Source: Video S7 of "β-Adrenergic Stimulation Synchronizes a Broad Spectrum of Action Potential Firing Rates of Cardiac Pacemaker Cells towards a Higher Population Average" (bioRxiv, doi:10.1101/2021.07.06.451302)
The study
The authors enzymatically isolate single pacemaker cells from the sinoatrial node of adult male guinea pig hearts and image calcium in each cell before and during β-adrenergic receptor stimulation (1 µM isoproterenol), to examine how responses compare from cell to cell.

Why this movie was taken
It is the control (basal, before isoproterenol) recording of one cell; a separate movie shows stimulation. The single greyscale panel shows Fluo-4 fluorescence (brighter when cytosolic calcium rises) in a living cell at 35°C, 63x oil objective, camera at 100 frames per second. The authors distinguish whole-cell transients, caused by action potentials, from local calcium releases, which are confined to parts of the cell. The movie is stated to last 5.96 s (597 frames, so about 10 ms per frame; only about half the frames in the file are distinct). No clock or scale bar is visible in the frames supplied. The bright round spots outside the cell are not identified.

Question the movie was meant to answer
Without stimulation, does calcium in this cell change over time, and if so when, where and how often?

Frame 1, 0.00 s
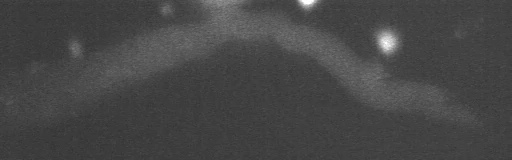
This is a single pacemaker cell from the guinea pig sinoatrial node, long and bent, with a broad arm that runs out of view and a thinner arm tapering to a point. In pacemaker cells generally, ryanodine receptors in the sarcoplasmic reticulum release calcium locally during diastole. The sodium-calcium exchanger then extrudes that calcium, carrying inward current that, together with funny current and calcium channels, drives the membrane to threshold. The action potential opens L-type channels, triggering release throughout the cell, after which SERCA and the exchanger return calcium to baseline. β-adrenergic stimulation raises cAMP and PKA activity and normally speeds this cycle. This recording sets the basal reference, asking whether the cell fires, makes only local releases, or stays quiet.

No whole-cell transient or local release is visible at this instant: Fluo-4 is dim and fairly even along the cell body. The absolute calcium level cannot be read here, because the background and the round bodies outside are dim too, so illumination may not be at full strength. The outer end of the broad arm is barely above background for the same reason, not necessarily because its calcium is lower. The round bodies outside are unidentified and should not be read as cell calcium. One frame cannot distinguish a pause between beats from a cell that is not beating.

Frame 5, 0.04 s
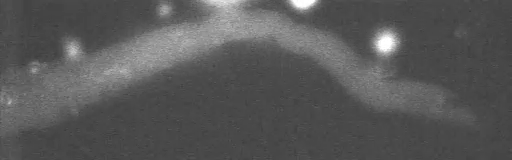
The cell cannot be said to have fired. Its Fluo-4 signal climbs along the whole visible length within 0.04 s, but the empty background and the round bodies outside brighten over the same frames, which calcium inside the cell cannot explain. Illumination coming up to full strength is the simplest cause, so the rise reports the recording starting rather than L-type channels and ryanodine receptors opening.

The bend and tapered arm approach a steady brightness sooner than the outer broad arm, where the neighbouring background is also late. That order therefore says nothing about where calcium is released first. A real change in calcium hidden beneath this rise cannot be excluded, but none is needed. No patch brightens on its own, so no local calcium release is evident either.

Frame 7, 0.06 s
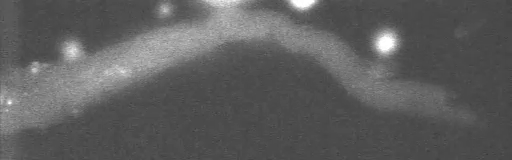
Cytosolic calcium shows no interpretable change. The outer broad arm catches up in brightness by 0.06 s while the bend and tapered arm are nearly level, but the background beside that outer arm and the round bodies there are catching up too. Late illumination at this end explains the order better than delayed release through ryanodine receptors, and no front can be inferred.

Small bright points at the outer end and a patch inside the broad arm become visible as the field brightens. They keep their positions, so they are probably dye-rich structures rather than local calcium releases. What the cell itself is doing remains open: it may be resting between beats, but its true diastolic level can be judged only once the background is stable.

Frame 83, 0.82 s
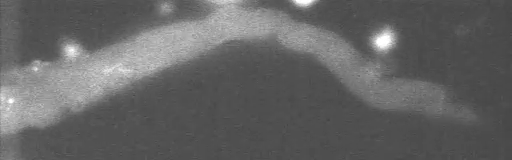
The cell passes through diastole and then builds toward a beat. Once illumination is steady, Fluo-4 stays nearly level from about 0.2 to 0.45 s, creeps up through 0.75 s and climbs faster to 0.82 s along both arms and the bend, while the background does not change. Such a slow, accelerating rise fits late diastole, when ryanodine receptor openings add up and the sodium-calcium exchanger turns that calcium into depolarizing current; calcium entry could contribute. Membrane voltage is not recorded.

A local calcium release appears in the outer broad arm at 0.58–0.61 s: one patch brightens for about 40 ms and fades without a whole-cell transient. It marks a cluster of ryanodine receptors opening on its own. Further patchy brightening near the base of the broad arm precedes 0.82 s, overlapping the general climb.

The cell's margins look sharper by 0.7 s, but objects outside sharpen too, so focus explains this better than shortening.

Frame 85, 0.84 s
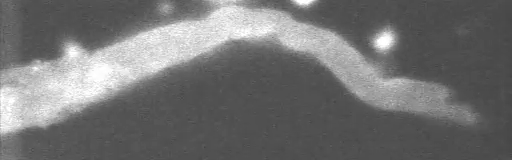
The cell is now in the fast upstroke of a whole-cell calcium transient. Fluo-4 gains modestly up to 0.83 s, then jumps by 0.84 s through the broad arm, bend and tapered arm together, while the background stays steady. A slow rise followed by an abrupt, global one fits an action potential opening L-type channels and recruiting ryanodine receptors along the cell. The climb up to 0.82 s was therefore the foot of this beat.

Relative to rest, the rise is greater along the margins than in a long oval in the middle of the broad arm, which lags. Release near the surface membrane would favour the margins, and the oval is probably the nucleus, which holds no release sites inside and fills by diffusion; in ventricular myocytes the nuclear transient is likewise delayed and slower (PMC6373492). The brightest spot overlaps the persistent patch at the edge of this oval, so dye-rich structure adds to it. No decay is visible yet.

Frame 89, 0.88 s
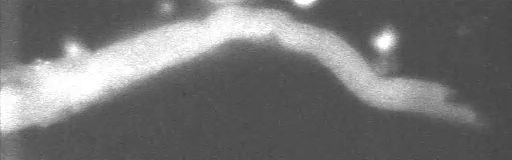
The transient peaks and begins to fall within this interval. Calcium rises steeply along the whole visible cell to a peak at about 0.85 s, and by 0.88 s Fluo-4 is easing back in both arms and the bend, still well above its level at 0.84 s. Release through ryanodine receptors is probably shutting down while SERCA and the sodium-calcium exchanger gain the upper hand; redistribution and buffering of calcium may also contribute.

The broad arm's margins turn over at once, while its deeper centre stays near maximum for another 10–20 ms. That would suit release that begins beneath the surface membrane and spreads inward, but much of the arm is saturated near the peak, which flattens the top and hides exact timing. The outer end as a whole shows no reliable delay behind the rest of the cell. No clear shortening accompanies the peak.

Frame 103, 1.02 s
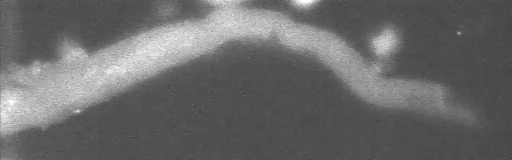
The cell clears calcium in steps. Fluo-4 falls quickest between 0.88 and about 0.92 s, flattens into a shoulder at roughly 0.94–1.00 s at more than half the transient's height, and begins a second, steeper fall by 1.02 s in both arms and the bend together. A simple slowing of SERCA and the sodium-calcium exchanger would not produce this break. Calcium influx or residual release probably holds the shoulder until the membrane repolarizes, after which influx stops and the exchanger can extrude faster; without a voltage record this is a guess.

The outer broad arm drops below the arm's middle. The middle is the oval that lagged on the upstroke, so delayed loss from a nucleus fits well.

A small point on the lower margin appears by 0.95 s and persists, but a speck outside the cell sharpens at the same time while outside bodies blur. The focus has shifted, so the point is probably not a local release, and edge changes are poor evidence of relaxation. No new beat begins.

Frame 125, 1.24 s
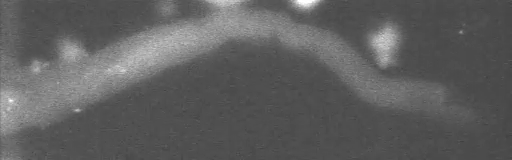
The cell completes a second phase of calcium removal and enters late decay. Fluo-4 falls along both arms and the bend together, fastest near 1.04 s and almost as fast as in the first drop after the peak, then slows after about 1.12 s and creeps down to 1.24 s. The step after the shoulder could mark repolarization ending calcium entry and letting the sodium-calcium exchanger work harder beside SERCA; the slow tail follows as free calcium runs down. The exchanger's inward current probably contributes to diastolic depolarization now, but voltage is not recorded.

The oval middle of the broad arm loses calcium later than everything around it and stands out most at about 1.1 s. Delayed on the rise and on the fall, it behaves as a nucleus would.

The points at the lower margin and outer end stay bright for over 200 ms while the cytosol around them dims, so they are not local releases, which in pacemaker cells usually last tens of milliseconds. No local release or new upstroke is evident. Nearly 0.4 s after the peak the cell is close to, but still above, its diastolic level.

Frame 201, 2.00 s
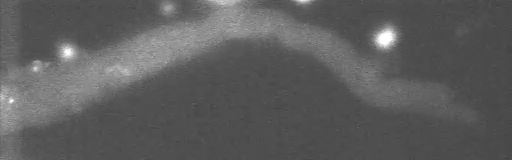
The cell stays in a long diastole, its calcium drifting slowly down with no new beat. Fluo-4 dims slightly along both arms, and the middle of the broad arm loses the excess it kept after the beat, as calcium leaving a nucleus late would do. SERCA and the sodium-calcium exchanger are probably approaching balance with resting leak and influx. More than 1.1 s has passed since the upstroke at 0.84 s. In a published set of rhythmically beating guinea pig pacemaker cells the mean cycle was about 0.41 s (PMC5612473), so this cell is already far slower, with diastolic depolarization apparently not yet reaching threshold.

No convincing local release appears. The lower-margin point fades as a speck outside the cell vanishes and outside bodies sharpen into compact spots, supporting my view that it reflected focus rather than release. The patch inside the broad arm persists, so it too is probably structural.

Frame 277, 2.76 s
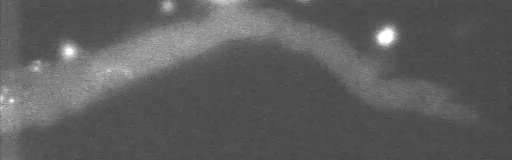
The cell remains in diastole without a beat, but its resting calcium is not quiet. A patch near the base of the broad arm brightens for about 40 ms at 2.25–2.29 s and fades, a local calcium release from a cluster of ryanodine receptors. It rides on a faint, diffuse rise along both arms that builds after 2.2 s and subsides by about 2.5 s, while the background stays level. Several clusters opening loosely together could produce this; the exchanger current they feed was evidently too little to reach threshold. A small focus change might add to the diffuse part, but not to one patch.

Calcium then sits at its lowest level since the beat until about 2.6 s and starts creeping up again by 2.76 s. The pause since the 0.84 s upstroke now exceeds 1.9 s, several times the usual cycle of such cells. In dormant guinea pig pacemaker cells, poor coupling between calcium release and membrane currents is one proposed reason for not firing (PMC8063038); a similar weakness could slow this cell.

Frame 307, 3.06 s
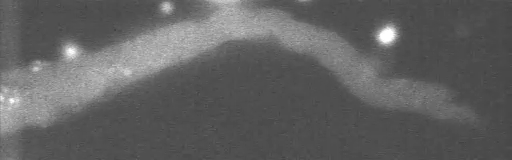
The cell makes a clear local calcium release and then climbs toward threshold. At 2.83–2.88 s a round patch in the outer broad arm brightens abruptly, peaks at 2.84–2.85 s and fades while spreading into the cytosol around it, within about 50 ms and with no whole-cell transient. Sudden onset and diffusive fading are what a cluster of ryanodine receptors opening briefly would give, and no fixed bright structure lies there.

Fluo-4 meanwhile creeps up along both arms and the bend from about 2.7 s, and rises faster after 3.0 s with the background level, reaching roughly a fifth of a full transient by 3.06 s. From 3.03 s several spots light up in succession, at the outer end and along the lower margin, before any fast upstroke. This pattern fits local releases summing in late diastole and feeding inward sodium-calcium exchange current, as reported in other guinea pig pacemaker cells (PMC5612473), although calcium entry may share in the general rise.

The margins look slightly crisper, but no shortening is resolved.

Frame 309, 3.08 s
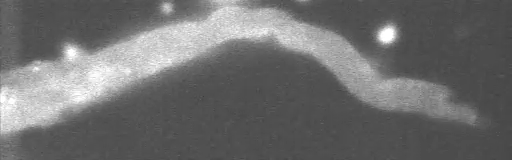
The cell fires again: the rise through 3.06 s was the foot of a whole-cell transient, now in its fast upstroke. Fluo-4 gains more by 3.07 s, then jumps by 3.08 s through the broad arm, bend and tapered arm to its tip, with the background steady. This again fits an action potential opening L-type channels and triggering ryanodine receptors along the cell. The cell waited about 2.24 s since the 0.84 s upstroke, so basal firing is very slow for a guinea pig pacemaker cell.

The brightening is still patchy at 3.07 s, strongest near the base of the broad arm and along its lower margin, and smooths as the rise becomes global. These may be late-diastolic release sites joining the upstroke, helped by fixed dye-rich structure at one of them. They precede the jump, but that alone does not show they triggered it. The oval in the middle of the broad arm again gains least relative to rest, as a nucleus would.

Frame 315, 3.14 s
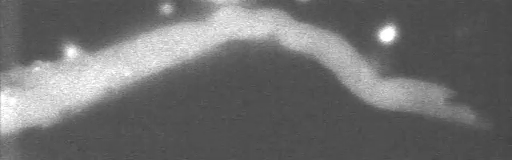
The cell's transient peaks and turns over within this interval. Fluo-4 jumps along both arms and the bend by 3.09 s, stays near maximum to 3.10 s, then falls in most of the cell from 3.11 s, while the background stays steady. Even so, calcium at 3.14 s remains above its 3.08 s level. A steep rise with a prompt fall fits a brief, synchronized opening of L-type channels and ryanodine receptors, after which release shuts down and SERCA, the sodium-calcium exchanger and buffers take over.

The margins of the outer broad arm fall first while its centre stays high for another 20–30 ms, as after the previous upstroke. Inward spread from release beneath the membrane could explain this, although saturation near the peak blurs the timing.

The patches seen at the foot blend into the arm and are no longer distinct at 3.14 s. Local release smoothed by diffusion would do this, but a bright cytosol would also mask fixed structure, so their loss does not decide between them. No clear contraction is resolved.

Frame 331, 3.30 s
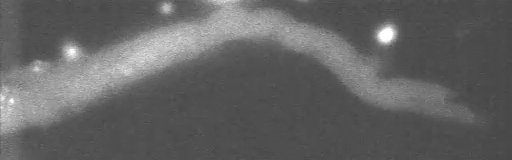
The cell clears calcium in the same two steps as after its previous beat. Fluo-4 drops quickly, slows into a shoulder at about 3.18–3.24 s, then falls steeply again from about 3.26 s in both arms and the bend, and is still dropping at 3.30 s. The break comes at a similar delay, a little under 0.2 s after the upstroke, which suggests a timed event in each beat rather than chance. Repolarization ending calcium entry and speeding extrusion by the sodium-calcium exchanger is a plausible cause, alongside SERCA uptake, but voltage is not recorded.

The outer broad arm goes from the brightest region to dimmer than the arm's middle. The oval there again rose least and now falls latest, strengthening the case for a nucleus.

A small patch near the lower margin stays in place and stands out as the surrounding cytosol dims, so it is probably dye-rich structure. The points at the outer end likewise persist rather than flicker. Edges soften slightly, which could be relaxation or focus.

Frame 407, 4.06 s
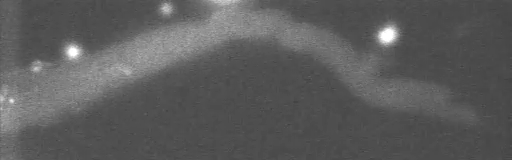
The cell returns to diastole, clearing the rest of its transient without firing again. Fluo-4 falls along both arms and the bend, steeply at first and then in a tail that is mostly over by about 3.7 s, and changes little to 4.06 s, as expected when SERCA and the sodium-calcium exchanger bring free calcium down until removal roughly matches leak and influx. The cell has now been quiet for nearly 1 s since its 3.08 s upstroke, less than half the one interval it has shown.

The oval in the middle of the broad arm is the last region to recover, taking about 0.5 s to come within a tenth of its rise above rest, against about 0.3 s elsewhere. Slow emptying fits a nucleus better than thickness alone, since thickness would scale the signal without delaying it.

The patch by the lower margin and the points at the outer end persist in place, supporting fixed structure. A faint brightening in the outer arm at 3.55 s is too weak to call local release.

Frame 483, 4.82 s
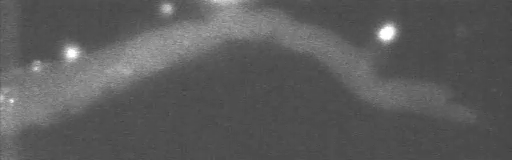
The cell stays in diastole without a beat, but it makes repeated local calcium releases. One patch near the lower side of the outer broad arm brightens abruptly at 4.24 s and lasts to about 4.30 s. A second, farther along the arm, brightens at 4.33–4.37 s and again at 4.56–4.58 s, close to where the release at 2.84 s occurred. Each fades within tens of milliseconds, and none spreads into a whole-cell transient. Clusters of ryanodine receptors opening on their own, repeatedly at favoured places, fit this well; the persistent dye-rich patches lie elsewhere.

A faint rise of calcium through much of the cell accompanies these releases between about 4.2 and 4.65 s and then subsides, so exchanger current from this activity was apparently not enough, this early in the cycle, to bring the membrane to threshold. The pause since the 3.08 s upstroke now exceeds 1.7 s, still shorter than the earlier 2.24 s interval, so it fits slow basal firing but says nothing new about regularity.

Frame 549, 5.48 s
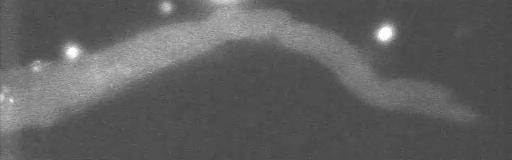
The cell's calcium reaches its lowest level of the recording so far, at about 4.9–5.2 s, and then climbs again. Fluo-4 creeps up along both arms from about 5.25 s and is clearly raised by 5.48 s, while the background stays steady. This resembles the slow climb before the 3.08 s upstroke, though it is shorter.

Local calcium release continues. A small patch low in the outer broad arm brightens weakly at 5.09–5.11 s and again at 5.35–5.38 s, at the same place as the release at 4.24 s. From about 5.37 s further patches brighten in the outer arm, and by 5.42–5.48 s they crowd near the base of the arm as the whole cell rises. Ryanodine receptor clusters firing more often and closer together would raise calcium in this way and add inward exchanger current, as the sarcoplasmic reticulum refills; calcium entry may also contribute, and voltage is not recorded.

No steep upstroke is visible yet. If a beat follows, its interval would be about 2.4 s, close to the earlier 2.24 s.

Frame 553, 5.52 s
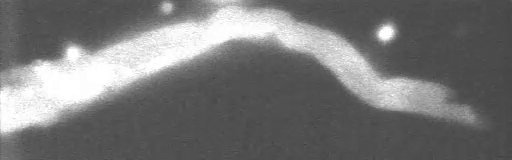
The cell fires its next beat: the slow climb at 5.48 s was the foot of a whole-cell transient, which surges at 5.50–5.51 s along both arms and the bend while the background stays steady. This again fits an action potential opening L-type channels and triggering ryanodine receptors throughout the cell. The upstroke comes about 2.42 s after the last one, against 2.24 s before, so basal firing looks slow and similar across these two intervals.

At 5.49 s patches near the base of the broad arm brighten more than their surroundings, in the region where release was already crowding before the surge and near patches seen at 3.07 s. Late-diastolic release from favoured ryanodine receptor clusters explains this well, although calcium was already rising everywhere, so a trigger role is unproven.

The oval in the middle of the broad arm again rises least relative to rest. By 5.52 s the signal is at its peak or just past it along most of the cell; the outer arm's margins have already begun to fall while its centre stays near maximum and partly saturated. No general decay is visible yet.

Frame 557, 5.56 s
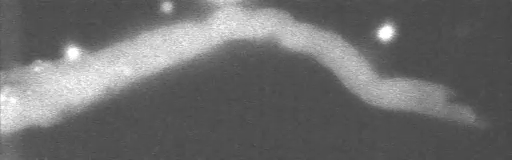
The cell's transient has turned over, and calcium is already falling along its whole length. Fluo-4 drops in both arms and the bend from 5.53 s while the background stays steady, within about 20 ms of the surge at 5.51 s, much like the turnover after the 3.08 s upstroke. Release through ryanodine receptors is probably terminating as SERCA and the sodium-calcium exchanger remove calcium, with diffusion and binding to buffers helping this quick first drop. The cell is still well above its resting level at 5.56 s.

The saturated zone in the outer broad arm shrinks inward and is gone by about 5.55 s, leaving a more even cytosol. That region now falls with the rest.

Small points at the outer end, along its upper edge and near the lower margin re-emerge as the cytosol dims, which favours fixed dye-rich structure over new local release. No clear shortening accompanies the fall.

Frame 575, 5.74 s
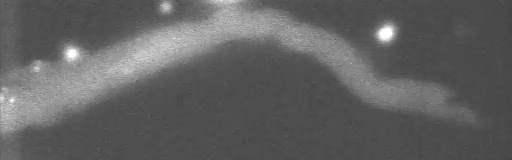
The cell is clearing calcium after its beat, again in two steps. Fluo-4 falls quickly to about 5.60 s, holds a shoulder at about 5.62–5.68 s, and then falls steeply from 5.69 s through both arms and the bend, fastest near 5.73 s. The shoulder has now followed all three beats and ends a little under 0.2 s after each upstroke. A timed event such as repolarization, cutting calcium entry and speeding the sodium-calcium exchanger, fits this regularity; SERCA is probably returning most of the calcium to the store throughout. Voltage would be needed to confirm it.

The outer broad arm again becomes clearly dimmer than the arm's middle. Three repeats of an oval that rises least and empties last make a nucleus the best explanation, though nothing here stains it.

The points at the outer end and upper edge stay in place as the cytosol dims around them, so they are not brief local releases; no other discrete release stands out. The lower margin and the bend's inner edge soften late in the fall, which could reflect relaxation or focus.

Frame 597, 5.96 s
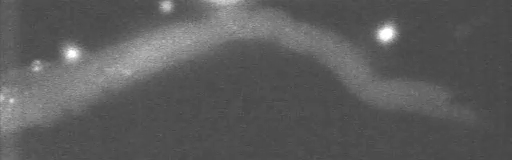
The cell is still lowering its calcium as the recording ends, with no new beat. Fluo-4 falls in both arms and the bend, more slowly after about 5.85 s, and remains slightly above its diastolic level about 0.45 s after the upstroke. SERCA and the sodium-calcium exchanger presumably slow as free calcium runs down. The oval in the middle of the broad arm again keeps the most excess, like a slowly emptying nucleus. A point near the lower margin sharpens at 5.78 s, but it lies where the persistent patch was, so structure or focus is likelier than local release.

Without stimulation, then, this cell made three whole-cell transients, at about 0.84, 3.08 and 5.50 s, or roughly one every 2.3 s. Between them it made brief local calcium releases, mostly in the outer broad arm, each followed by no beat of its own, and before each beat calcium climbed slowly along the whole cell. Two intervals suggest slow, fairly regular firing but cannot establish rhythmicity.

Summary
A sinoatrial pacemaker cell depolarizes slowly between beats. Funny current, calcium channels and sodium-calcium exchange, fed partly by local calcium release, are known to drive it to threshold. The action potential then triggers release throughout the cell, and SERCA and the exchanger clear the calcium.

This cell made three whole-cell transients. Fluo-4 surged along both arms and the bend at about 0.84, 3.08 and 5.50 s, each time after a slow climb lasting a quarter to nearly half a second that steepened in the last 50–100 ms. The near-simultaneous surge fits action potentials, though voltage was not recorded. Calcium turned over within about 20–40 ms, fell quickly, held a shoulder, fell steeply again a little under 0.2 s after the upstroke, and came close to rest within about 0.3–0.4 s. During diastole small patches, mostly in the outer broad arm, brightened for tens of milliseconds and faded: local calcium releases. The brightening in the first 0.1 s was shared by the empty background and reports illumination, not a beat.

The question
Yes: without stimulation, calcium in this cell changes over time, as whole-cell transients and as local releases. The transients involve the whole visible cell and come 2.24 and about 2.42 s apart, roughly one every 2.3 s. That is more than five times the mean basal cycle of about 0.41 s in a published set of rhythmically beating guinea pig pacemaker cells (PMC5612473). The frames at 0.83–0.88, 3.06–3.14 and 5.48–5.56 s show the upstrokes and peaks.

Local releases appear at 0.58–0.61, 2.25–2.29, 2.83–2.88, 4.24–4.30, 4.33–4.37 and 4.56–4.58 s, with weaker ones at 5.09 and 5.35 s. The clearest is at 2.84–2.85 s. Places in the outer broad arm are used more than once. Further patches just before the beats merge into the general rise. The count is a minimum, since small or out-of-focus releases could be missed, and two intervals cannot establish regularity.

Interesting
1. Local releases recur well before threshold without starting a beat, while before each upstroke they merge into a climb of the whole cell. Their exchanger current may be too small or too scattered until the store refills and clusters open together, which could help explain the long cycle. The releases and the climb are secure; their role as trigger is not. Simultaneous voltage recording, with ryanodine or exchanger block, would test it.

2. Calcium falls in two steps after all three beats, with a shoulder (about 0.94–1.00, 3.18–3.24 and 5.62–5.68 s) and then a second steep fall. Repolarization ending calcium entry and speeding extrusion is a plausible cause. I am confident of the pattern, not the cause. Voltage recording, or a clamp that varies action potential duration, would test it.

3. An oval in the middle of the broad arm rises least relative to rest at each upstroke and empties last, taking about 0.5 s against 0.3 s elsewhere. A nucleus fits, as nuclear transients in ventricular myocytes are delayed and slower (PMC6373492). Nuclear staining with confocal imaging would settle it.

